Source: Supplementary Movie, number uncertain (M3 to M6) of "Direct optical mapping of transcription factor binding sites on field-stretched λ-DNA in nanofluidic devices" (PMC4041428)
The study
The authors build fused-silica chips in which shallow nanoslits (60 nm deep, 10 µm wide, 200 µm long) connect deeper microchannels. They use an electric field to stretch λ-DNA carrying quantum-dot-labelled E. coli RNA polymerase and image where the protein sits.

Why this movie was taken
It is a cell-free test of the channel surface treatment. Streptavidin quantum dots (50 nM, shown in magenta) are driven by an applied electric field from the microchannel into the nanoslit; the on-screen label mentions no DNA. The paper's buffer contains PVP to passivate the walls. A title card opens the movie and marks the microchannel as the strip along the bottom edge, the micro-nano interface just above it, and the nanoslit filling the rest. Single panel, epi-fluorescence. 150 frames; frame interval and scale are not given.

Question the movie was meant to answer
How do streptavidin-coated quantum dots behave in the treated nanoslit, and do they stick to its walls?

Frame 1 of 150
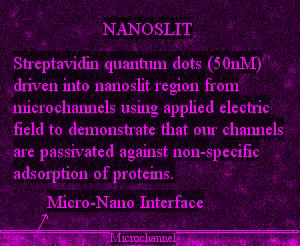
This is a cell-free system in which streptavidin, a tetrameric biotin-binding protein, coats fluorescent quantum dots that an electric field moves through a fused-silica chip. Bare silica is negatively charged in most buffers and readily adsorbs protein. In other microfluidic work, PVP coats such walls, masking adsorption sites and damping electroosmotic flow, so charged particles move mainly by their own electrophoresis. Coated dots are typically some 15–25 nm across, so in a 60 nm deep slit they are never far from a wall and should meet it constantly by diffusion. That makes the slit a demanding test: dots that bind should stay fixed and accumulate, whereas dots on a well-passivated surface should keep moving and leave no residue. This matters because a stuck dot could be mistaken for labelled RNA polymerase on DNA.

The dots are already present on both sides of the interface. The microchannel glows strongly, probably because its greater depth puts more dots in the light path, while the nanoslit holds a weaker haze with scattered faint, blurred spots, probably single dots or small clusters. The title card hides much of the slit, and one frame cannot show whether these dots are drifting or adsorbed, so passivation is still untested here.

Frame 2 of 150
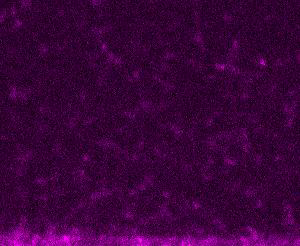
With the title card gone, streptavidin-coated dots can be seen scattered through the whole visible slit, so they have already passed the interface and travelled well inside. They form no dense band just within the entrance, where strongly adsorbing dots would be expected to collect first. The few spots that could be seen around the card have no clear counterparts in the same places now, which favours mobile dots over fixed ones. Blinking, common in quantum dots, could also make spots vanish, and the card frame may not directly precede this one.

Many spots are faint and smeared, as expected if dots diffuse and drift during the exposure. A few are brighter and more compact; these may be slower dots, small clusters or dots briefly held at a wall. Only whether they persist in later frames will tell. Flow direction cannot yet be read, so passivation is supported but not proven.

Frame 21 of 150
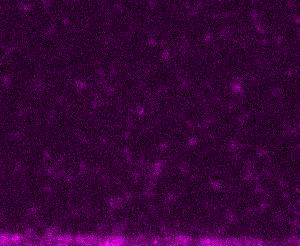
The electric field is carrying the streptavidin-coated dots inward through the slit, with strong diffusion on top and no visible build-up on the walls. Over these frames the pattern of spots as a whole shifts away from the microchannel by about 1.6% of the visible slit depth per frame, with no net sideways shift. Diffusion scatters each dot about as far or farther within one frame, so single smears still point in different directions.

The bright, compact spots seen earlier are gone from their places, so those dots were not lastingly adsorbed. Blinking alone explains this poorly: stuck dots that blink should flash back at the same sites, and no site clearly recurs. One bright spot, about midway across the right half and well inside the slit, may be a single dot lingering for several frames, but its position shifts, which suggests slow wandering rather than firm attachment.

The number of dots and the haze stay about the same, with no growing band at the entrance, so arrivals are probably balanced by departures deeper in the slit. Passivation now looks better supported, though brief wall contacts would escape notice.

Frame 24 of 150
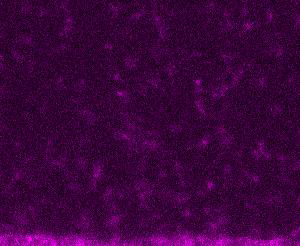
Most streptavidin-coated dots remain mobile over these three frame steps, and nearly the whole pattern of spots has turned over. The bright dot followed earlier no longer holds a compact spot: elongated, weaker smears lie around its former position, as expected if it or its neighbours moved during the exposure. Other long streaks deeper in the slit point in different directions, because diffusion within one exposure rivals the distance the field carries a dot; taken together, the spots still shift inward.

One compact spot nearer the entrance is an exception, recurring in almost the same place in every frame of this interval while creeping slightly sideways. It may be one dot slowed by transient wall contact, or a slowly diffusing cluster; successive dots passing nearby cannot be excluded. This qualifies the earlier statement that no site clearly recurs, but a few frames do not show lasting adsorption. No band of dots builds up at the entrance, so the passivated walls still appear to bind few dots durably.

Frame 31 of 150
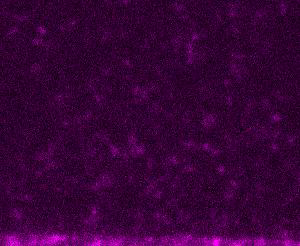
The dot near the entrance that looked like the best candidate for wall binding does not hold its place. It weakens and smears, a brighter, broader spot shows for one frame close to the same site, and by the end of the interval no compact spot remains there. Release from a brief wall contact would explain this, but so would a free dot or cluster wandering off, or several dots passing in turn. Blinking could hide a bound dot for a few frames, so a return to that exact site would revive the case for adsorption.

Elsewhere the streptavidin-coated dots keep exchanging positions almost completely from frame to frame. Their streaks share no direction, and over so few frames diffusion leaves the inward shift seen earlier poorly measured, though nothing suggests it has reversed. Neither the haze nor the number of dots in the slit clearly rises. One bright spot at the microchannel edge holds its place over the last two frames, too briefly to call it stuck.

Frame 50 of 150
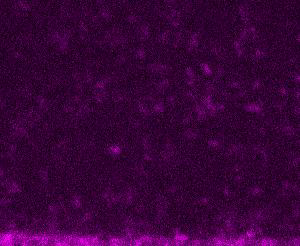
The streptavidin-coated dots continue to exchange through the slit without building up on its walls, and the field still carries them inward, probably more slowly than at the start. The pattern as a whole shifts inward by about 0.8% of the visible slit depth per frame, roughly half the early pace, again with no net sideways shift. A weaker drive could cause this, but diffusion and the small number of bright dots make the difference uncertain. The bright spot at the microchannel edge has left its place, so that dot, or group of dots, was not durably held there.

One compact spot midway into the left half of the slit lies almost where a spot lay at the start of the interval. Such a return could mean a blinking bound dot, but three frames ago the nearest bright spot sat to one side, so a mobile dot arriving there by chance is more likely. Deep in the right half, bright spots have stayed in one neighbourhood over the last several frames, changing from compact to bent to elongated. This may be a single dot or cluster wandering locally, perhaps with brief wall contacts, although its identity is uncertain.

With no clear rise in haze or dot number, passivation still appears to prevent lasting adsorption.

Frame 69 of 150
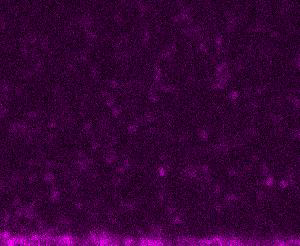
The field carries the streptavidin-coated dots inward while they diffuse, and still none is clearly anchored to the wall. The pattern as a whole moves deeper by about 1.6% of the visible slit depth per frame, close to its early pace. The compact spot in the left half, which could have been a blinking bound dot, does not reappear at its exact site. Only weaker spots or smears lie nearby, so a mobile dot is the better reading.

One bright spot makes the motion visible. It appears near the microchannel edge, hovers at nearly one depth for about four frames, then moves deeper in uneven steps, shifting sideways both ways, and covers some 17% of the visible depth in ten frames. It may be one dot or small cluster drifting inward with diffusion on top; the halt could be a brief wall contact or chance. Dots swapping identity could produce the same sequence, but its net direction matches that of the other dots. To its right, a dot traces a curved smear within one exposure, as expected for diffusive motion.

The entrance gains no band of dots and the haze does not rise, so lasting adsorption remains rare or absent, though brief wall contacts could be missed.

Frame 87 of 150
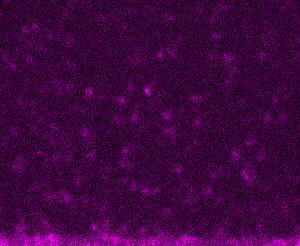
The electric field is carrying streptavidin-coated dots inward, as the pattern as a whole and one bright dot both show. All spots together shift deeper by about 1.9% of the visible slit depth per frame. The compact spot that moved in from the microchannel edge can plausibly be followed further, reaching about a third of the visible slit deeper. Its advance is uneven: it pauses at nearly the same depth while shifting sideways, becomes faint smears just before the end, then appears compact again farther in. Drift with diffusion on top would give this path, and the pauses could include brief wall contacts. Identity is least certain through the smeared stage.

Early in the interval, near the right edge and not far inside the entrance, a bright compact spot keeps its depth for several frames while creeping sideways, stretches into a smear and is then gone. A freely carried dot should have advanced noticeably in that time, so this may be a brief wall contact and release, or a slow cluster that stalled by chance.

Most other dots exchange positions almost completely between frames. No spot stays fixed and no band forms at the entrance, which still argues against lasting adsorption to the treated walls.

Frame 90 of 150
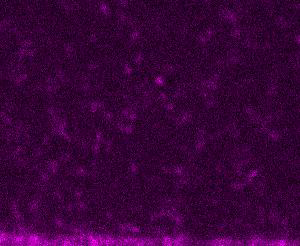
Two bright objects, probably slow dots or small clusters, outlast the nearly complete frame-to-frame turnover of the other streptavidin-coated dots, yet neither is anchored. The brighter one, near the middle of the slit, is the compact spot at the end of the path followed before, and it stays compact through all four frames. It takes two steps deeper, then falls back slightly while shifting steadily sideways. The other, in the right half nearer the entrance, stays in one neighbourhood, slips slightly toward the microchannel, then returns as an elongated smear.

A cluster would diffuse more slowly and look brighter, and repeated brief wall contacts could also slow a dot. Small displacements every frame argue against durable adsorption, although exchange between neighbouring dots remains possible for the second.

The reversal, and the second object's lack of net advance, do not overturn the inward drift. Over three frame steps diffusion moves a single dot about as far as the field does, so single dots should sometimes stall or slip back, and the spots taken together still shift inward. No band forms at the entrance, so passivation still appears to hold.

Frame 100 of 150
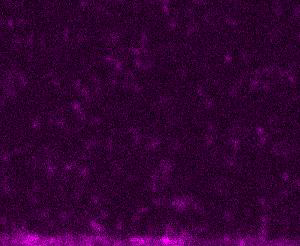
The field draws streptavidin-coated dots inward, the spots as a whole moving deeper by about 1.8% of the visible slit depth per frame. The bright central object, probably a slow dot or small cluster, advances ahead of this average while shifting sideways: it moves deeper in several similar steps, dims, and can plausibly be followed as a weaker spot almost to the far end of the view. A similar bright spot that appears shallower and well to one side is then probably another dot. Nothing stays anchored along the path.

The second object, in the right half, is the better candidate for retention. It becomes diffuse, slips slightly toward the microchannel, shines brightly again near its starting place, and only then can plausibly be followed deeper, ending as an elongated spot. It lingers in one small neighbourhood for about half the interval while the average dot is carried on. Repeated brief wall contacts, a slowly diffusing cluster or neighbouring dots replacing one another would all fit; a dot fixed to the wall would not shift between frames as this one does.

The other dots turn over almost completely, and a bright spot just inside the entrance lasts only briefly. With no residue at vacated sites or growing band at the entrance, the treated walls still show no durable binding.

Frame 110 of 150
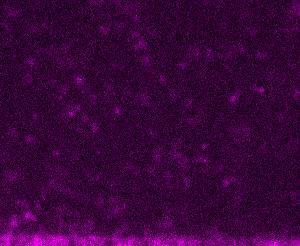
Streptavidin-coated dots continue to be carried inward under the field, with diffusion on top. In the right half, a bright object, or a small group of dots, can plausibly be followed deeper throughout the interval. It moves in, slips back slightly, then advances again, with the largest step at the end, while wandering sideways. A second spot nearby makes its identity ambiguous, but its direction is that of the spots as a whole.

In the left half, a spot near mid-slit is the clearest candidate yet for a bound, blinking dot. It holds almost exactly the same place for three frames, first compact and then elongated, gives way to haze and displaced smears for two frames, then a compact spot returns within a hair of the site. A dot that blinks or briefly touches the wall could do this, but so could passing dots, and the smears around it show that mobile dots were close by, so the site is worth rechecking.

Several dots gather just inside the entrance on the left. They change positions between frames, so recent entry from the microchannel explains them better than adsorption. No band spans the interface, and durable wall binding remains unseen.

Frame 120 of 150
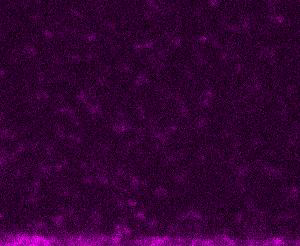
The field is still carrying streptavidin-coated dots inward: the spots as a whole move deeper by about 1.9% of the visible slit depth per frame, and the right half shows it in single objects. Two bright dots or small clusters start there side by side. The outer one can plausibly be followed throughout, advancing over a quarter of the visible slit's depth while wandering sideways, with its depth almost unchanged between two late frames; it is faint near the end, where its identity is weakest. Its neighbour slips back once, then also moves deeper before its identity is lost. Diffusion on top of slow drift would give such uneven paths, though dots swapping identity remains possible.

The group just inside the entrance on the left disperses within a few frames, supporting passage rather than adsorption. The mid-slit site flagged for rechecking shows no exact recurrence; spots and a curved smear appear around it, so passing dots fit better than a bound, blinking one. A loose cluster now lies inside the entrance nearer the centre, but the wall gains no lasting band, so passivation still appears to hold.

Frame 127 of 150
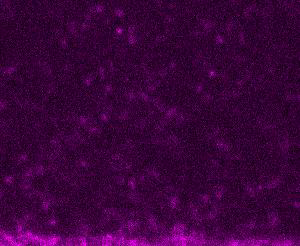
Streptavidin-coated dots keep passing through the slit, diffusion being superimposed on slow inward drift. The loose cluster inside the entrance breaks up. One bright dot from it can plausibly be followed as it hovers at about the same depth, becomes diffuse, then moves deeper in the later frames. The bright object in the right half does much the same, shifting sideways before it advances and then stops again. Diffusion or brief wall contacts could explain the pauses. That both advances come late might hint at a change in drive, but two uncertain paths cannot show it, and the spots as a whole show no clear change of pace.

Near mid-slit, a long smear stays in one neighbourhood but changes orientation between exposures before a compact spot appears there. This fits a dot, or several, wandering diffusively rather than moving in one imposed direction.

More signal protrudes from the microchannel edge at the end, probably dots entering, but it changes too readily to count as an adsorbed band. Durable binding to the treated walls is still not seen.

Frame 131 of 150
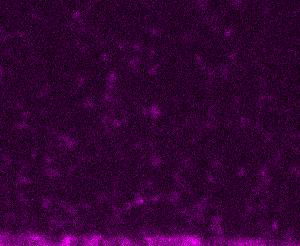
Streptavidin-coated dots continue to wander through the slit as the field carries them slowly inward, and still none settles on the treated walls. The best path begins with an elongated spot near the middle, about a quarter of the way in from the interface. It can plausibly be followed as compact, then smeared, then fainter, moving a little deeper at each step, roughly a tenth of the visible depth in all. It moves sideways almost as far, so a straight field-driven path does not describe it; drift plus diffusion, or neighbouring dots swapping identity, would.

Closer to the entrance, a compact spot gives way to a curved smear, then a small group, then a bright spot with smeared flanks. One or more dots probably came in and then wandered at similar depth, perhaps with brief wall contacts.

The signal protruding from the microchannel edge is gone within a frame, which confirms mobile dots rather than an adsorbed band.

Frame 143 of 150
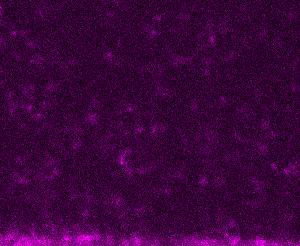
Streptavidin-coated dots still enter and are carried inward without binding durably; over this interval the spots as a whole move deeper by nearly 1.8% of the visible slit depth per frame. A bright dot near the entrance can plausibly be followed deeper through two large steps, then stalls as a compact spot at nearly the same place. Its signal next lies closer to the microchannel, a spot returns almost to the stalled site, and that site is empty at the end. Brief wall contact or a blinking bound dot could explain the recurrence, but the displaced intermediate position fits a wandering dot, or several passing dots, better.

A second dot, first an elongated smear near the entrance, probably moves inward, then hovers and finally forms a crescent. One dot turning during the exposure, or several dots side by side, would give that shape, whereas pure field-driven drift would not. Both advances follow the direction of the other dots, but neighbours may have swapped identity. The bright central spot of the last note is gone from its site, and no adsorbed band forms.

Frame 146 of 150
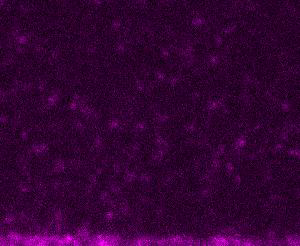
The field keeps carrying streptavidin-coated dots inward, and one path shows it cleanly. The dot or small group that formed the crescent can plausibly be followed through every frame: it straightens into a slanted smear, becomes a compact spot, then weakens. It moves deeper each time, in two similar steps and a shorter one, covering about 15% of the visible slit with little sideways shift, roughly three times the average pace, so diffusion probably added to the drift here. Near the right edge, another bright spot also moves deeper in smaller, uneven steps.

Not every dot agrees at every moment. Deep in the right half, a spot seems to slip toward the microchannel, then nearly halts for one frame; diffusion, brief wall contact or dots swapping identity could explain it. Most other dots turn over, as before.

A bright spot at the microchannel edge toward the right stays in nearly the same place for three frames and is absent in the last. A second, toward the left, keeps its place through all four frames. Dots may hesitate at the slit mouth, touch a wall there, or follow one another in the crowded microchannel; neither spot demonstrates durable binding, and no adsorbed band builds up.

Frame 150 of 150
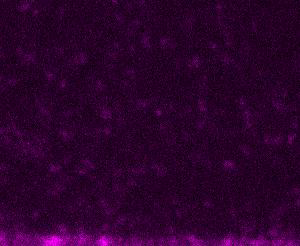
The streptavidin-coated dots stay mobile to the end, and the spots as a whole still shift inward at about the usual pace, although single bright dots do not all follow. In the left half, the dot or cluster that had just run inward stays at nearly the same depth for four frames while shifting sideways both ways, and only two weaker spots lie nearby in the last frame. Diffusion working against the drift, or a cluster slowed near a wall, would explain this path; its sideways steps rule out firm attachment.

The slow object near the right edge almost halts for three frames, then moves deeper. Brief wall contact and release is possible, as is slow diffusion of a cluster, but it is not lastingly bound. Most other dots turn over, and the spot that lingered at the left of the microchannel edge is gone from its place. The microchannel dims together with the slit in the final frame, so this is a change of illumination or exposure and not a loss of dots.

Over the whole movie no adsorbed band grows and no site is shown to hold a dot durably. The treated walls therefore appear well passivated, although brief contacts remain unresolved.

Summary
In this cell-free test, an electric field drives streptavidin-coated quantum dots from a deep microchannel into a 60 nm slit, where diffusion brings them repeatedly against the treated walls. Dots that bind should stay fixed and accumulate, whereas dots on a passivated wall should keep moving. No frame interval is given, so times are frame numbers.

Dots already occupy the slit at frame 1. Taken together, the spots shift inward by about 1.6% of the visible slit depth per frame with no net sideways shift, so an average dot would cross the view in about 60 frames. Diffusion spreads each dot by about 2.4% of that depth per frame along each axis, so smears point in many directions and single dots stall or slip back, but drift outweighs diffusion after a few frames. The inward shift runs through the movie, probably slower around frames 31–50. Bright dots make it visible: one can plausibly be followed from just inside the entrance at frame 59 almost to the far end of the view at 99, another through the right half from about 95 to 118. Groups near the entrance disperse (110–120, 127–131), and neither a lasting band nor a rise in haze or dot number develops by frame 149. The dimming at frame 150 affects the microchannel too and is not a loss of dots.

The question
The streptavidin-coated dots are carried inward through the slit while diffusing, and none is shown to bind durably. The movie answers clearly that widespread, lasting adsorption does not occur over its length: no site in the slit stays bright, although a typical dot stuck for about ten frames should have stood out. In another movie of the same paper, a dot attached to tethered, stretched DNA stays compact in one place for some 60 frames, which shows what a held dot looks like. The movie answers only partly whether dots stick at all. A few spots linger (21–24, 68–72, 87–95, 105–110), but halts are no commoner than equally large runs ahead of the average drift, as expected from diffusion alone. Contacts of a few frames, blinking and identity swaps remain unresolved. Without an untreated slit, the movie cannot credit the treatment itself; without a field-off phase it cannot separate electrophoresis from residual electroosmotic or pressure-driven flow; and streptavidin's behaviour need not predict that of RNA polymerase.

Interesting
1. Some bright, compact objects outlast the general turnover (frames 59–120). They may be streptavidin-linked clusters, which diffuse more slowly, or single dots repeatedly touching the wall; the one that lingers at 87–95 before moving on is the best candidate for retention. Confidence is moderate that they are slower, low about why. Faster single-particle tracking could compare brightness, blinking and diffusion; excess biotin would test for binding through streptavidin's biotin sites.

2. Bright spots linger for a few frames at the microchannel edge (near 31 and 143–148). Dots may hesitate at an electrostatic or confinement barrier before entering, although successive arrivals could look the same. Confidence is low. Varying salt and field strength, and imaging with the field off or reversed, would test this.

3. The slit holds sparse dots beside a bright microchannel. Depth probably explains much of this, but charged walls may also exclude dots: free entry at 50 nM predicts about two dots per square micrometre. Confidence is low without a scale. Calibrated counts at several salt concentrations and slit depths would separate these explanations.

